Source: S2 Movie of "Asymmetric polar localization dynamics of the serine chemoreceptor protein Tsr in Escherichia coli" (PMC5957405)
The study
The authors use single-molecule fluorescence microscopy and photobleaching in living E. coli to ask how Tsr, a membrane protein of the chemotaxis machinery, comes to be located at the cell poles. The K-12 strain (BW36931) makes a Tsr-Venus fusion at a low level from a single chromosomal copy. Cells are stuck to coated glass.

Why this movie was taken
To detect newly made Tsr-Venus. Fluorescence already present was bleached first; in the general protocol, cells were then kept dark for 1 min so new protein could appear, lit for 20 s for imaging, and the cycle was repeated. White signal is Venus fluorescence (488 nm excitation). The four panels are four sequential movies cut from recordings of the same cell, played together; their order is not stated. Labels mark the "old" and "young" poles; the authors call the pole brighter in time-integrated images old. The printed clock runs from 0 to 2070 ms, about 30 ms per frame. No scale bar.

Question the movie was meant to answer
Where do newly made Tsr-Venus molecules appear, and how does the signal at each pole change under continuous illumination?

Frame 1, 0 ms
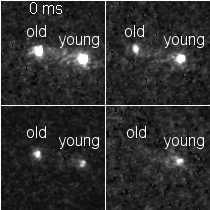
Tsr is E. coli's serine receptor, an inner-membrane protein. In other work, its dimers join into trimers and, with CheW and the kinase CheA, build cooperative arrays, mostly at the poles, that relay serine levels to the flagellar motors. New Tsr is inserted through the Sec machinery. It could enter along the side wall, diffuse and be captured at a pole, or be inserted near the pole itself. Bleaching the existing Tsr-Venus leaves mainly receptors that become fluorescent in the dark interval to report where new protein sits, and continuous light then extinguishes them.

At the start, this cell already holds fluorescent Tsr at its poles: both poles carry compact spots in three recordings, while in the fourth only the young pole is clearly lit. The balance varies, with the young pole brighter in one recording and the old pole in another, so fresh signal is not reserved for the old pole. A faint haze along the cell body, clearest in the first panel, probably includes mobile receptors blurred within one exposure, though autofluorescence could contribute.

Venus must mature before it shines, so these spots mark where receptors are now, not necessarily where they were inserted. Some light may also come from Venus recovering from a reversible dark state.

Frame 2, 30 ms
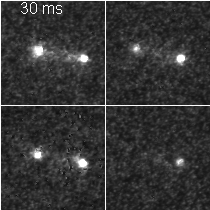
The polar Tsr stays put while its Venus tags begin to change under the light. Every lit pole keeps its spot in place, as expected for receptors held in, or confined near, polar clusters. Signal falls most at the young pole in the first recording, by about a quarter at the young pole in the fourth, and by about a fifth at the old pole in the second. Bleaching or blinking of a few Venus molecules probably explains this better than receptors leaving.

The third recording goes the other way: the young pole, dimmer than the old one at the start, is now the brighter. Its background also rises, so part of the gain could be illumination or display scaling, but a uniform change would not reverse the order. A dark Venus may have switched on, or a receptor may have moved in from the faint signal beside that pole. Transfer from the old pole is unlikely, since membrane receptors typically diffuse only one or two tenths of a micrometre in 30 ms.

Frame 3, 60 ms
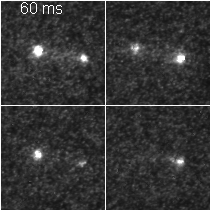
In the third recording, the young pole loses most of its Tsr-Venus signal within one frame and keeps only a faint patch, while the old pole of the same cell stays bright. A loss of light or focus across the whole cell would not spare the old pole. Several Venus tags probably bleached or went dark almost together, which fits a spot made of few fluorophores. Receptor escape is less likely, because no comparable spot appears along the cell body and the old pole does not brighten. A later return of signal would favour blinking, or new arrivals, over bleaching. The young pole's gain at 30 ms was therefore brief and should not be read as lasting receptor capture.

Elsewhere Tsr remains polar. The young pole dims again in the first recording, holds steady in the second and brightens slightly in the fourth, so the tags at one pole are not fading in step with those in the other recordings. In the fourth, faint light beside the young pole, toward midcell, could be a mobile receptor, but one frame does not show whether it moves.

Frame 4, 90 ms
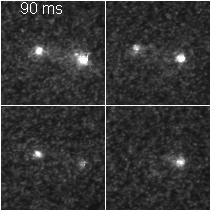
In the first recording, the young pole gains Tsr-Venus signal while the old pole dims, reversing their order within one frame. Bleaching can only remove light, and a shift in illumination would not push the two poles in opposite directions. Some Venus tags at the young pole probably returned from a dark state, or mobile receptors entered from the adjacent membrane. The old pole is too far away to have supplied them in 30 ms. A small separate spot now sits just midcell of that cluster, perhaps a receptor near the polar cap, but one frame cannot show whether it is arriving, leaving or noise.

In the third recording, the old pole now dims too, while the young pole stays faint, so its earlier loss has not reversed and bleaching remains likely. The second recording holds nearly steady. In the fourth, the haze midcell of the young pole persists, making pure noise somewhat less likely, though no movement can be traced.

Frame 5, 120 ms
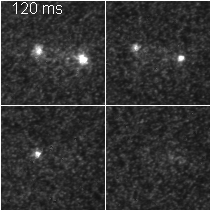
In the fourth recording, the young pole loses nearly all its Tsr-Venus signal in one 30 ms step, leaving a faint patch barely above background. So abrupt a loss suggests that the spot held very few active Venus tags, perhaps one, and that they bleached or entered a dark state; a large cluster would normally fade through many smaller steps. The receptors themselves probably remain at the pole, unseen. No comparable spot appears elsewhere in the cell, although a fast-moving receptor could blur into the background, and this cell has no second lit pole to rule out a focus change.

In the third recording, the young pole now fades almost to background while the old pole persists, further favouring bleaching there. In the first, the old pole dims again but the young pole stays bright. The small separate spot beside it is no longer distinct, so it gives no evidence of stable capture. The second recording keeps both poles, with a smaller, dimmer young spot.

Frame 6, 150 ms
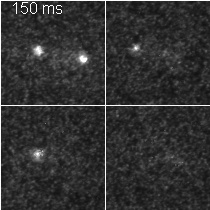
In the second recording, the young pole abruptly loses its Tsr-Venus signal: a compact spot brighter than the old pole at 120 ms is gone 30 ms later. The old pole of the same cell dims only modestly, so a lapse in light or focus cannot be the main cause. The last few active Venus tags, perhaps just one, probably bleached or went dark, leaving unseen receptors in place. Faint haze lies midcell of the lost spot, so escape into the side membrane is possible, but it is too weak to account clearly for the missing light.

In the third and fourth recordings the young pole stays near background, making brief blinking less likely, though longer dark states remain possible. The third's old pole is broader and less sharply peaked, perhaps from receptors spread within the polar cap, or noise. The first keeps both poles. Signal now outlasts the young pole at the old pole in two recordings, which could reflect more active tags there or replenishment; these frames cannot tell.

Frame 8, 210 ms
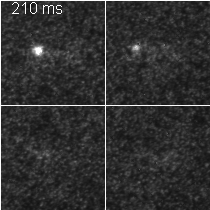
Tsr's polar spots are now going dark one by one. In the first recording, the young pole dims by 180 ms and is indistinguishable from background by 210 ms, while the old pole of the same cell stays bright, so neither lost illumination nor a whole-cell focus change explains it. Partial then complete loss fits at least two active Venus tags bleaching or blinking off in turn, although one tag switching off mid-exposure could look similar. No displaced spot appears that would mark an escaping receptor.

In the third recording, the old pole is compact and bright at 180 ms, then collapses to a faint patch at 210 ms. Its broad shape at 150 ms was therefore probably noise rather than receptors spreading within the cap.

The second recording keeps a dimmer old-pole spot; the fourth shows only unsustained haze. All four young poles have now lost their compact signal and two old poles remain lit, so the old pole tends to last longer but is not exempt. Its tags may be more numerous; replenishment is not shown.

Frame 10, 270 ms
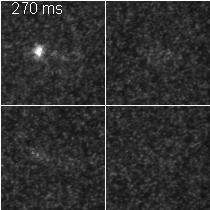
In the second recording, the old pole loses its last visible Tsr-Venus: the spot is still compact at 240 ms, slightly brighter than at 210 ms, then gone 30 ms later. Loss to background in one step, without a preceding fade, suggests that one active Venus tag, or very few, remained and then bleached or went dark. The receptor itself may still be there. Faint haze remains along the cell body, but it was already present at 210 ms, so it is weak evidence that a receptor escaped. With no other lit pole in this recording, a focus change cannot be strictly excluded.

The first recording's old pole stays bright and in place. It probably holds several active tags in receptors confined there, and its small changes in shape look like noise. The third keeps only a weak patch near the old pole, perhaps residual or mobile receptors, and the fourth shows no sustained spot. No pole has regained a compact spot, which favours bleaching over short blinking.

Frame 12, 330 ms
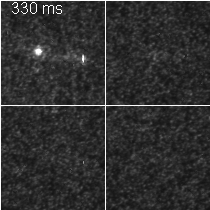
The young pole in the first recording regains Tsr-Venus signal at 330 ms, after about 100 ms of darkness. Compression has cut the spot to a sharp streak, but the streak sits exactly on the pole and its midcell-free side keeps the soft, graded edge of a fluorescent spot, so it is probably real light whose brightness cannot be trusted. A Venus tag leaving a dark state on a receptor still held there explains a return to the same place; arrival of a mobile receptor from nearby membrane is also possible, though none is seen approaching. A much fainter fleck at the matching place in the third recording has no such soft edge and is probably only compression.

The old pole in the first recording keeps its receptors in place, as expected for a polar cluster. Its spot stays large and bright at 300 ms, then is more compact at 330 ms with its centre still bright. Some tags may have gone dark while others kept emitting, but spot width also fluctuates with noise, so this is not a clear bleaching step.

In the third recording, the weak patch beside the old pole is gone by 300 ms, which fits a few last tags switching off or mobile receptors moving away. The second and fourth recordings show at most haze.

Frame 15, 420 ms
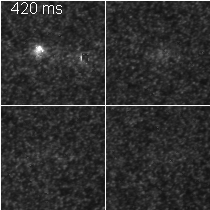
The young pole in the first recording is fully lit again at 360 ms, so its loss at 210 ms was not permanent bleaching of all its tags. It carries a compact spot of plausible Venus width, in place at the pole and nearly as bright as the old pole, and by 390 ms this is gone. A Venus tag probably left a dark state and switched off again, though a receptor arriving from nearby membrane is possible. Compression blanks out the centre of this site at 420 ms, but soft light surrounds the blank, so the pole may already be lit again there.

At 390 ms a faint patch stands above background about a third of the way from the young pole toward the old one. It could be a mobile receptor blurred within the exposure. It is much dimmer than the lost polar spot and lies farther off than a membrane receptor would be expected to diffuse in 30 ms, so it is not good evidence that the polar receptor escaped.

The old pole of that cell stays bright and fixed throughout, still consistent with several active tags on confined receptors. In the second recording, diffuse light lingers along the cell body, perhaps mobile receptors or autofluorescence. The other two stay dark.

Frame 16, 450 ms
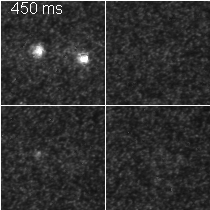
The young pole in the first recording shows strong Tsr-Venus signal again, in place and as bright as the old pole, so at least some of its receptors were still there but unseen. This is its second return in about 100 ms, which favours Venus tags switching back from a dark state. In other work, the related fluorophore eYFP blinked on millisecond scales and entered longer dark states under 488 nm light (PMC4571581). Arrival of a mobile receptor remains possible, but the faint patch seen toward midcell at 390 ms cannot be linked to this spot. Compression still distorts the spot's edges, so its exact brightness is uncertain, and it may have begun to return by 420 ms. The 270 ms inference that lost spots were mainly bleached now looks too strong for this pole.

The old pole stays lit and fixed. If only one or two tags returned at the young pole, the similar brightness would mean the old pole also holds fewer active tags than I suggested.

In the third recording, a faint compact spot appears exactly at the old pole and stands above background, so one tag has probably recovered there. The second recording's haze has faded, consistent with mobile or flickering signal.

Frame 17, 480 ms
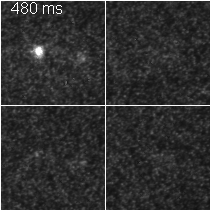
The young pole in the first recording loses most of its regained Tsr-Venus signal within one frame, leaving a faint, diffuse patch. The old pole of the same cell becomes more compact with a brighter core, so neither weaker light nor whole-cell defocus explains the loss. Both returns, around 330 to 360 ms and again at 450 ms, were brief and at the same pole. This fits one or a few Venus tags on polar receptors flickering between bright and dark states. The patch could come from a tag that switched off partway through the exposure, or from a receptor spreading into nearby membrane; its low signal cannot decide.

The old pole's gain could be a tag switching back on, but its sharpness has fluctuated before, so it does not show new Tsr arriving.

In the third recording, the old-pole spot weakens but stays in place, as a held receptor would. A weaker spot also lies on its young pole, just above background, perhaps a brief return of a single tag there. The second and fourth recordings have no compact polar spot.

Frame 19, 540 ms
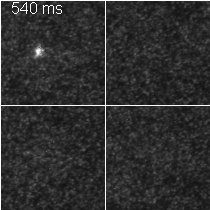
The old-pole cluster in the first recording is now losing light in stages while its receptors stay put. Its spot shrinks around a still-bright core by 510 ms and is smaller and dimmer at 540 ms, which fits some Venus tags bleaching or going dark while at least one keeps emitting. This graded decline contrasts with the one-step losses at other poles and supports several active tags here. Compression roughens the spot at 540 ms, however, and this pole has fluctuated before, so the steps cannot be counted.

The young pole of that cell is dark by 510 ms and stays dark, so the patch at 480 ms was the end of its brief return. Very faint haze lies toward midcell at 510 ms, but no spot links it to either pole, so it does not show a receptor escaping.

In the third recording, the weak old-pole spot is gone by 510 ms: any recovery of a tag there was short-lived. The second and fourth recordings still show no compact polar signal.

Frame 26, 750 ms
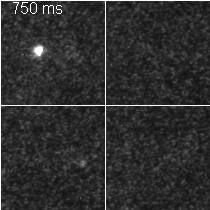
The old-pole Tsr cluster in the first recording swings from its weakest signal so far to a very bright, compact spot, without leaving the pole. It recovers by 570 to 600 ms, collapses within one frame to a small, dim spot at 630 ms, partly recovers by 690 ms, dips again at 720 ms, then jumps at 750 ms. The background does not rise with it, so stronger illumination is unlikely, though a brief focus change remains possible. Such repeated rises and falls at one site fit Venus tags moving in and out of dark states, several of them returning nearly together at 750 ms; no approaching spot suggests incoming receptors, and independent maturation of several new tags in 30 ms is unlikely. I read the 540 ms dimming too firmly as staged loss, since much of it was reversible.

In the third recording, the old pole flickers weakly at 570 ms and more faintly at 690 ms, and the young pole regains faint signal from 660 to 750 ms, always at the same place, with weak or distorted traces between the clearer frames. One or a few receptors at each pole probably carry tags that switched back on, though capture of a mobile receptor is possible. The second and fourth stay dark.

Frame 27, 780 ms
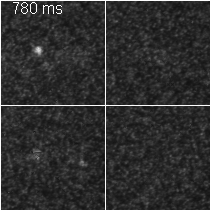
The old-pole Tsr cluster in the first recording loses much of the signal it had just regained, while its receptors stay at the pole. The saturated spot of 750 ms drops in one frame to a moderate, compact one, with no matching fall in background. Some Venus tags probably bleached or went dark again while at least one kept emitting, although a tag switching off partway through the exposure could also leave an intermediate signal. So brief a burst fits fluorophore switching better than lasting addition of new receptors. Faint light toward midcell is too close to background to count as a receptor escaping.

In the third recording, the young pole keeps its weak spot in the same place for a second frame, which makes noise less likely and fits a confined receptor carrying one or a few active tags. A faint patch also returns at the old pole, but compression marks make it uncertain. The other two recordings show no sustained polar Tsr.

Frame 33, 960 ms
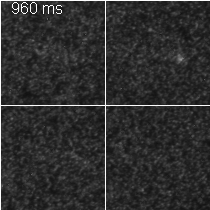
The old-pole Tsr cluster in the third recording becomes visible again, then goes dark. It brightens sharply at 810 ms, stays in place for five frames, and is gone at 960 ms. Held polar receptors whose Venus tags switched back on fit this best; late maturation of a tag or an unseen arrival remains possible. Its earlier disappearance therefore need not have been bleaching, and the patch I doubted at 780 ms was probably real. The weak young-pole signal is lost by 810 ms.

In the first recording, the old pole is still bright at 900 ms, nearly lost at 930 ms, and dark at 960 ms for the first time, so its last active tags bleached or switched off. The dip at 840 ms shared with the third recording is probably compression, since the recordings were made separately.

The second recording regains a compact spot exactly at its young pole, fixed there at 930 and 960 ms after almost 800 ms without one. It probably marks one or a few tags on receptors held at that pole; after so long a gap, late maturation or a newly captured receptor is harder to exclude than in the quicker flickers.

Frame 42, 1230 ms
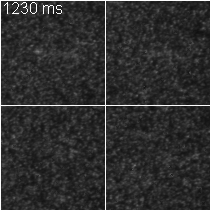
The old-pole Tsr cluster in the first recording starts to flicker back, so the darkness at 930 to 960 ms was not complete bleaching of its tags. A weak, broad patch appears there at 1080 ms and is absent at 1110 to 1140 ms. A compact, brighter spot stands at almost the same place for two frames, at 1170 and 1200 ms, then drops to a faint remnant at 1230 ms. Repeated returns to one site, with no spot seen approaching, fit one or a few Venus tags switching on and off on receptors held at the pole. A newly matured or newly captured receptor could give one such return but explains the repetition less well.

In the second recording, the young-pole spot of 960 ms is lost by 990 ms, so its reappearance was brief. Faint haze along that cell at 1050 ms and again at 1230 ms could be mobile receptors or autofluorescence, and it is too weak to show escape from the pole. The third and fourth recordings show no sustained Tsr signal.

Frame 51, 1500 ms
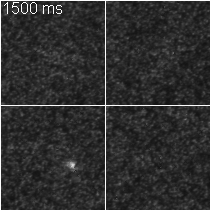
The third recording now shows Tsr-Venus away from the poles: a compact spot on the cell body, about a quarter of the pole-to-pole distance short of the young pole and off the cell's midline, probably in the side membrane. The site is dark through 1440 ms, carries a weaker spot at 1470 ms and a bright one at 1500 ms. The background does not rise, so stronger illumination is not the cause. The young pole itself stays dark. The spot barely shifts between the two frames, whereas a freely diffusing receptor would be expected to wander and blur, so this is probably a slow or held receptor, or a small lateral cluster. In other work, about a third of Tar receptors were in small lateral clusters rather than the large polar ones (PMC2691949). A tag leaving a dark state, a newly matured Venus or a receptor that slowed there could each have lit the spot. It appeared in place, so the frames do not show where it was inserted.

In the first recording, the old pole is dark at 1320 ms, returns at 1380 ms, weakens to a trace by 1440 ms and is gone by 1470 ms. This is another return to the same site, supporting switching tags on confined receptors, though compression makes the brightness unreliable. The second and fourth recordings show no clear Tsr signal.

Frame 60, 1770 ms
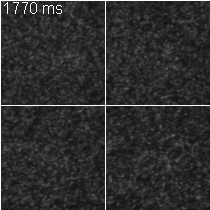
The off-pole Tsr in the third recording stays put and then goes dark. Its spot is brightest at 1530 ms, still compact at 1560 ms, nearly gone at 1590 ms with a faint remnant at the same site, and absent by 1620 ms. Over about 100 ms it shifts by no more than a few hundredths of the pole-to-pole distance, without moving toward the young pole. That favours a receptor held or moving very slowly in the side membrane over one drifting freely to the pole. In other work, lateral receptor clusters stay fixed to the local cell wall for generations (PMC6202326), but a spot this brief cannot show that this is such a cluster. The end fits one or a few Venus tags switching off or bleaching, and no displaced spot suggests escape. No other site is lit in that recording to rule out a shift of the whole cell, but the poles had held their places in earlier frames.

The young pole of the second recording lights up at 1530 ms, distorted by compression, and carries a weak compact spot at 1560 ms before fading by 1590 ms. This is a second return to that pole after more than half a second of darkness, probably a tag recovering on a held receptor. Dim patches in the first recording come and go near background and cannot be traced as moving receptors. By 1770 ms no recording shows a clear spot: most tags are now bleached or dark, which does not mean Tsr has left the poles.

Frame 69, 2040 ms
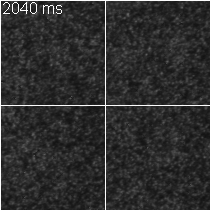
The cell's Tsr stays dark at both poles and along its sides through 2040 ms: no recording regains a compact spot, and the dim patches that come and go do not hold a position. Most tags have probably bleached, but the second recording's young pole lit up again after almost 800 ms of darkness, so a pause of under half a second cannot exclude tags in long dark states. The receptors themselves are probably still in place.

New protein would not be expected to replenish the signal here, since synthesis at low expression and Venus maturation take far longer than 270 ms.

Across the movie, most clear Tsr signal appeared at the two poles. The main exception was the spot on the cell body in the third recording at 1470 to 1560 ms, which stayed where it appeared; no convincing spot travelled along the side wall to a pole. None of this settles where Tsr is inserted: during a minute of darkness, a mobile receptor could diffuse a cell length and be captured before imaging began.

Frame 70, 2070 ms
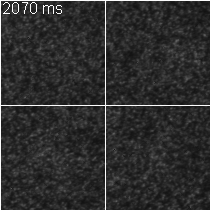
The cell's Tsr-Venus shows no visible change in this last 30 ms: both poles stay dark in all four recordings, and the faint grain along the cell body rearranges without forming a compact spot. Most Venus tags that were fluorescent at the start have therefore bleached or remain in long dark states, while their receptors are probably still at the poles.

All four recordings follow the same cell, so its poles carried fluorescent Tsr at the start of separate light periods, at both poles in three and clearly at the young pole in one. That fits new receptors reaching either pole during the dark intervals, although Venus recovering in the dark could contribute. A fluorescent receptor was also seen once on the cell body, so Tsr is not confined to the poles. The longer-lasting signal at the old pole in some recordings may reflect more active tags there, and does not show that new Tsr is inserted there.

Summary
Tsr is an inner-membrane serine receptor that, in other work, forms polar arrays with CheW and CheA. After bleaching, fluorescent Tsr-Venus should come largely from protein that matured in the dark, plus any Venus recovering from dark states.

At 0 ms, this cell carries Tsr-Venus at both poles in three recordings and clearly only at the young pole in the fourth. Under continuous light, the polar spots dim or vanish in place, often within one 30 ms frame, as expected for few active tags on confined receptors. The fourth recording's young pole is lost by 120 ms, the second's by 150 ms, and the second's old pole by 270 ms.

Some losses reverse. The first recording's young pole returns around 330 to 360 and at 450 ms, and its old pole surges at 750 ms and flickers until about 1440 ms. The third's old pole is lit again from 810 to 930 ms, and the second's young pole at 930 to 960 and 1530 to 1560 ms. At 1470 to 1560 ms the third recording shows one compact spot on the cell body, about a quarter of the pole-to-pole distance short of the young pole. No clear spot remains after 1590 ms. The receptors probably stay in place, unseen.

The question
The movie answers partly. Fluorescent Tsr was at both poles by the time imaging began (0 ms). One clear spot appeared away from the poles (1470 to 1560 ms) and stayed where it appeared; none travelled convincingly along the side wall. Where Tsr was inserted stays unknown, because Venus matures slowly and a minute of darkness allows diffusion and capture. Dark-state recovery could also supply some signal.

The signal change is shown more clearly: both poles fall to background by 2070 ms, by abrupt losses (120, 150, 270 ms) interrupted by returns (450, 750, 810, 930 ms). The old pole outlasts the young in the first loss of signal in three recordings, but in the second recording the late returns are at the young pole. The authors also named the old pole for its integrated brightness, so this is not independent evidence of preferred delivery.

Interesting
1. Polar signal repeatedly returns at the same site (first recording, 330 to 1440 ms; second recording's young pole after almost 800 ms of darkness). Venus tags on held receptors probably switch between bright and dark states, as the related eYFP does (PMC4571581), which could inflate counts of new Tsr. I am fairly confident of the returns, less of the cause. Repeating the dark cycles with protein synthesis blocked, allowing for already-made Venus to mature, and imaging fixed cells would test it.

2. The off-pole spot in the third recording holds its place for about 100 ms, so a receptor may be held or slowed in the side membrane near the young pole. Small lateral clusters and solitary receptors are common in other work (PMC2691949). I am confident of the position, but it is a single event and may be a recovered tag, not new protein. Mapping many such spots, with a marker for CheA or CheW, would show whether they are lateral clusters or receptors on their way to a pole. Fainter haze between the poles, clearest in the first recording at 0 ms, could be faster receptors or autofluorescence; a strain without Venus would separate them.

3. The balance between poles differs among recordings at 0 ms: young brighter in the second, old brighter in the third, young alone in the fourth. A few receptors may reach either pole by chance. This is tentative, with one cell; many cycles per cell, compared with a binomial expectation, would test it.

